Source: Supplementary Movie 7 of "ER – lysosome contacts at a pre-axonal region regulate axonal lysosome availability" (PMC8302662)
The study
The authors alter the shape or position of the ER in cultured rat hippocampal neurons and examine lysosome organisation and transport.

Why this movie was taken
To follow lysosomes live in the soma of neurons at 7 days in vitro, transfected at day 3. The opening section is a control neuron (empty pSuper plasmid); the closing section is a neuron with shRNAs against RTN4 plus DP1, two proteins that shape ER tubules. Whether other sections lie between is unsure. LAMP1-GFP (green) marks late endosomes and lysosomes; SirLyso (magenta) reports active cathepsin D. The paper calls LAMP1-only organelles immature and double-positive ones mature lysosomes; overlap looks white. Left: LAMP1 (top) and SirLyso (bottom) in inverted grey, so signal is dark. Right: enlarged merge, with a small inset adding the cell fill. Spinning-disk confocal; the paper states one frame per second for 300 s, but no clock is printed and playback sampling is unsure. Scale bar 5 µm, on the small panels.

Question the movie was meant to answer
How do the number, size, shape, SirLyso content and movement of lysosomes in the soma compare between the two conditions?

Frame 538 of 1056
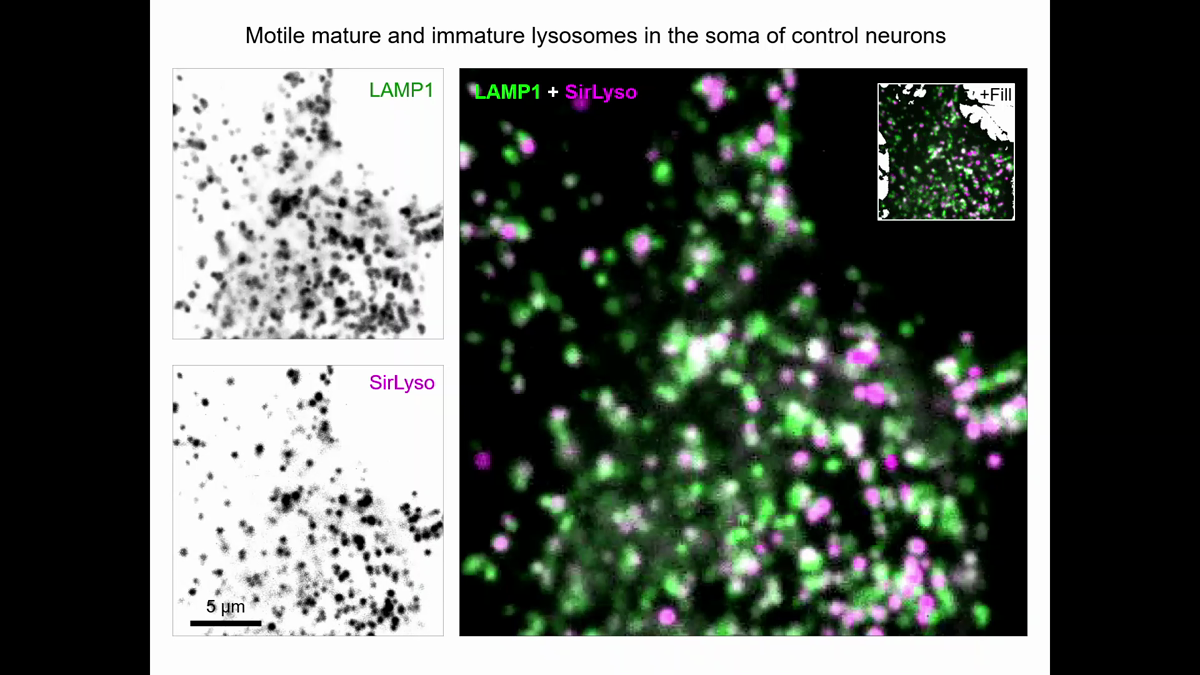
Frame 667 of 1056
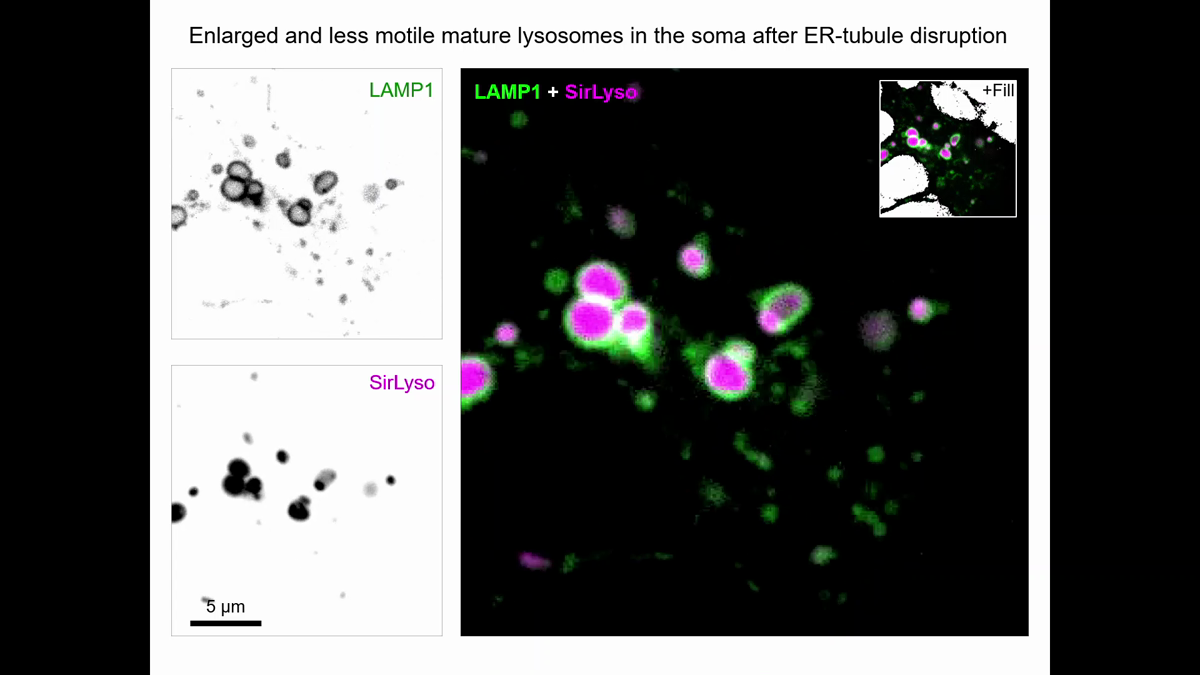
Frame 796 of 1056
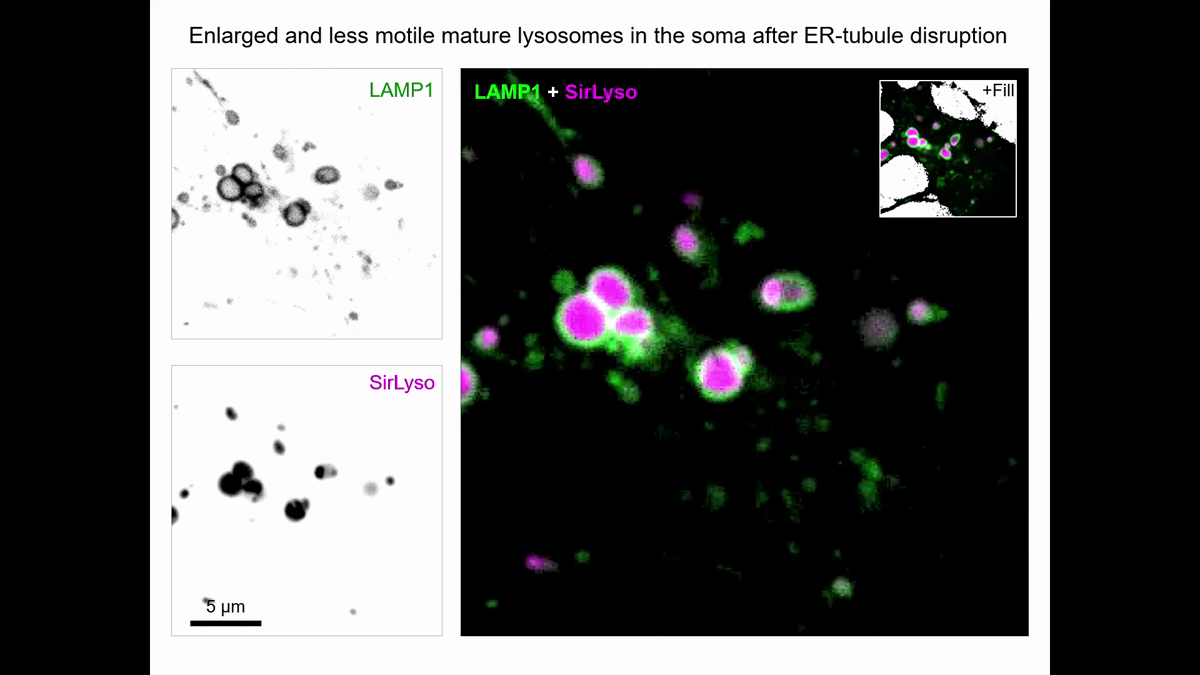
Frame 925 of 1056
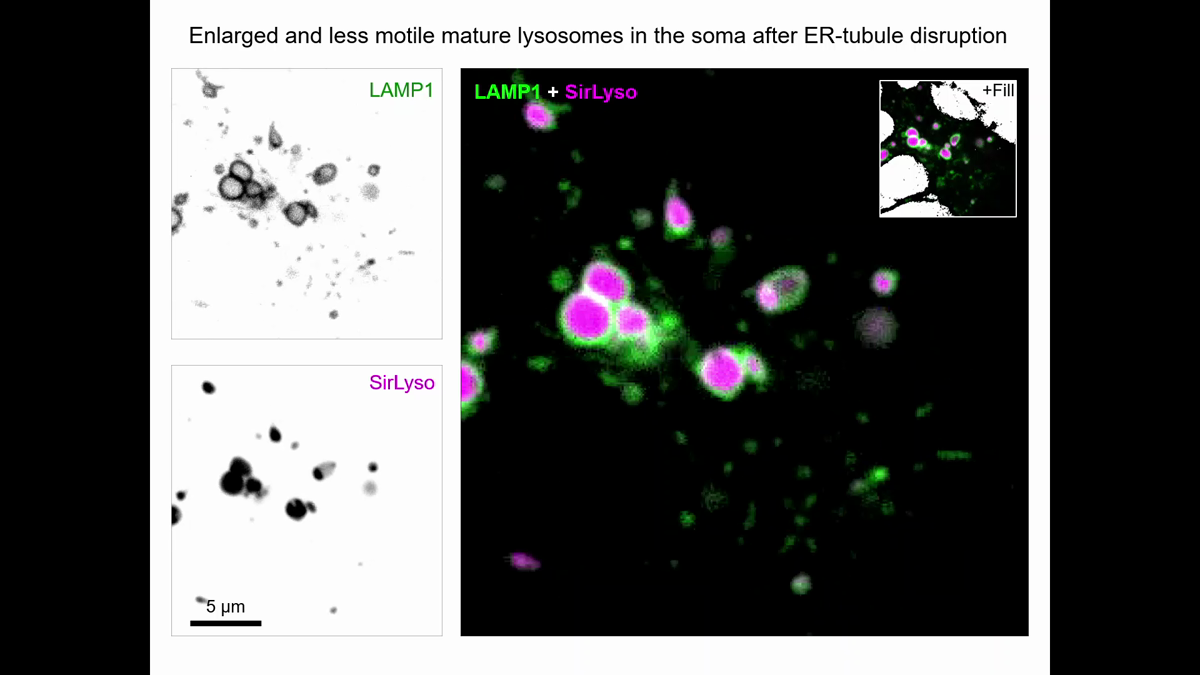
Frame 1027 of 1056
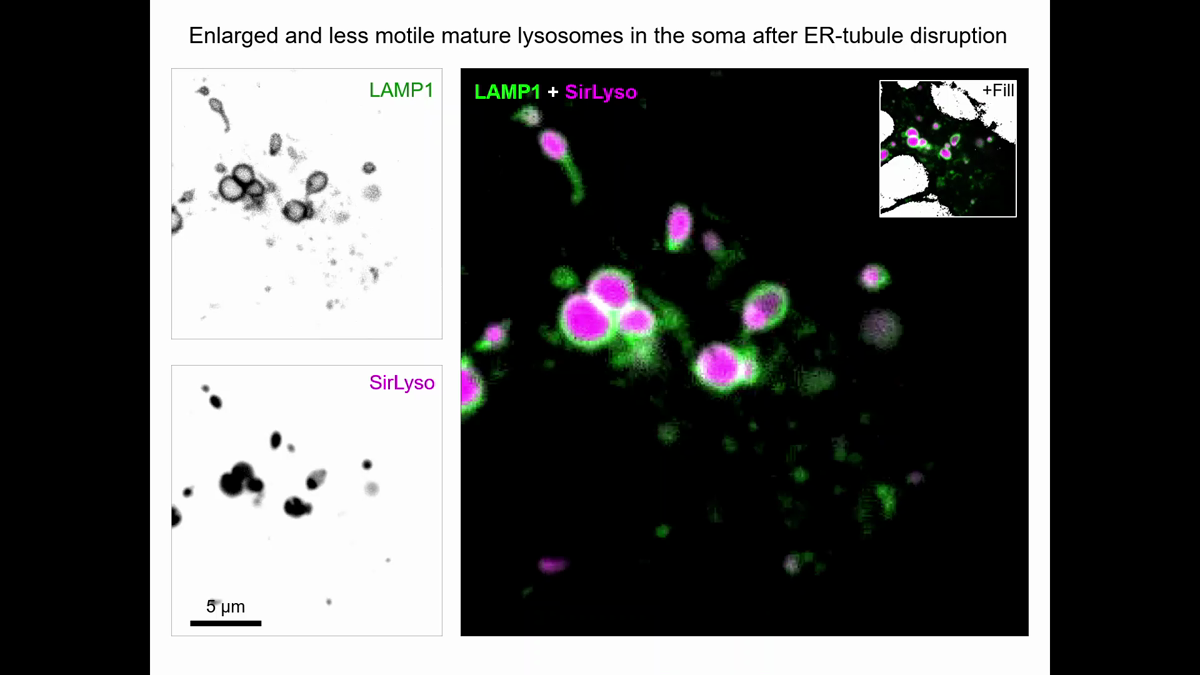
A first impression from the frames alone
A LAMP1 strand lies ahead of one mature lysosome on both its outbound and return runs. Frames: this lysosome lies behind a thin LAMP1 strand pointing to the field's edge (792-821) and moves about 2.5-3 µm that way by 880. After a pause (880-939) a SirLyso-free tail grows from its opposite pole (968-1027), and the body then travels about 1 µm back along the tail's direction. Known: kinesin and dynein can pull membrane tubules along microtubules. Inference: traction is focused on a small membrane patch that moves ahead of the body, and the pulled pole switches when direction reverses. This would be transport without scission: a tubule that cannot be cut ends up towing its parent. Earlier notes treat the two runs separately; the pole switch links them. The outbound strand later separated, so it may have been another organelle ahead on the same track.

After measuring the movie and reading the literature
Lysosome travels beside membrane strands; towing remains unproven
In one neuron lacking two ER-shaping proteins, one lysosome had thin membrane ahead of it in all three of its runs, but strands also sat at both ends while it was still and its return tail tended to lengthen after movement, so pulling by a tip that changes ends was not shown.

Not tested: membrane continuity, microtubules, motors, control or rescue neurons. The one test of cause that the movie permits, whether the strand moves first, is mixed and comes out against towing for the return tail. Everything rests on one neuron.

The lysosome and its strands are real. Above the large trio a SirLyso-filled lysosome goes out about 4.3 um in two runs, with a 37 s pause between, then returns about 1.1 um. The trio stays in place. Thin LAMP1 material lay ahead in three of three runs, and on the first the body became a teardrop below an apparently continuous strand (frames 781-783).

A clean switch of pole is not seen. The back tail extends in three episodes, and only the third goes with a sustained return. Through this time LAMP1 stays at the original front pole, hidden by the printed label in the merge but visible in the grey panel. The outbound strand lasts through the pause, shows a gap at 793-809, and its far part stays while the body closes on it. A second mature lysosome also collides at 985-991.

Timing: back-tail length follows backward movement by about 7 s in three of three windows (p<0.01), with no tail-first signal. The front strand precedes outward movement in one of three windows (p=0.04, uncorrected). A neighbouring lysosome gives a positive case: it rises when its upward strand is out (r=0.58), and four of four detected onsets precede a rise. Yet its correlation peaks at or just before zero lag, and one of three sham directions was not null. Shared motors, towing faster than the 1.3 s sampling, and focus change would all fit.

My reading is that unstable tubules and the body are moved on one track, sometimes in concert. Towing keeps about one chance in five as the account of this lysosome.

The nearest paper is the source itself, which reports unstable tubules that elongate and retract after failed fission (text, Fig. 4j, Movie 8). Its Methods treat short displacements from remodelling as immobility, and Supplementary Fig. 3a plots fewer motile lysosomes. I found no analysis of strand side against direction. Opposing adaptors that extend and retract lysosomal tubules are known. What is left is a modest lead. Movies 5, 6 and 8 could not test it. Faster imaging with labelled microtubules, and bleaching to test continuity, would decide.

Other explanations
1) Towing by an uncut tubule, pole switching on reversal (about 20%). For: teardrop and strand at 781-783; third tail as the return begins. Neighbour B: upward velocity 0.043 um/s with strand, -0.012 without; r=0.58 in frames 801+, shift-null maximum 0.26, but weaker earlier (651-799 r=0.27 at lag 0, null maximum 0.25); 4 of 4 detected strand onsets were followed by upward movement in 8 s (0.09-0.81 um). Against: B peaks at 0 to -1.3 s (body-first 0.57 exceeds tip-first 0.44); its sham directions right and left are null but 'down' is not, so background or a lower tail may contribute; B goes through focus change at 741-747. In A, detected onsets do not start runs: front 809 (paused), 875 (already moving), 1003 (moved away); back 945 (0.04 um). That detector missed visible onsets at 781 and 905-907, so it is incomplete. Back tail is body-first. 
2) The outbound strand is mainly another organelle ahead on the same track (about 15%). For: knob, gap 793-809, far part left in place. Against: apparently continuous at 781-791 and 841-853. 
3) Return driven by the collision at 985-991 (about 5%). For: coincidence with the fastest apparent shift, partly a merged-centroid artefact. Against: return was already slow-moving at 969-985 and continued after. 
4) Drift: unlikely, the trio stays in place by eye.

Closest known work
Nearest: PMC8302662 (source; opened): same knockdown, same elongating and retracting LAMP1 tubules after failed fission. Left as new: only a possible link between the side of the strand and body movement, in one neuron. 
PMC11188082 (opened by passages): LRRK2-driven lysosomal tubules elongate with JIP4, probably by kinesin, and retract through RILPL1-dynactin. Same: opposing forces on metastable lysosomal tubules. Differs: damaged lysosomes, other cells; the passages concern tubules, not towing of the parent. 
PMC4071412 (review, opened by passages): runs, pauses, reversals and membrane tension tied to tubule fission. 
Abstracts or openings only: PMC5412567 (failed endosomal tubule fission at ER contacts), PMC10203878 (StARD9 kinesin in lysosome tubulation), PMC10662051 (reconstituted vesicles reversing with opposing motors).

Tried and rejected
Annulus asymmetry vector: none for A, r=0.23 for B (null 99% 0.18); contaminated by neighbours. Strict contiguous length breaks at narrow gaps; ray search used instead, but back values near 3.2 um at 771-779 are the trio, not a tail, so windows starting at 777 and 897 were also run (777-779 still contain it). Frames 985-1005 excluded because a visitor merges with A. First draft said the strand never predicted later movement in A; corrected, since one of three windows gives p=0.04 for the front strand, and body-first lags, then unreported, are significant for the back tail. Fig. 4j as the same event: times match frames 723-747 but the pictures do not clearly match; no identity claimed. Movie 5 too small. Control not measured.

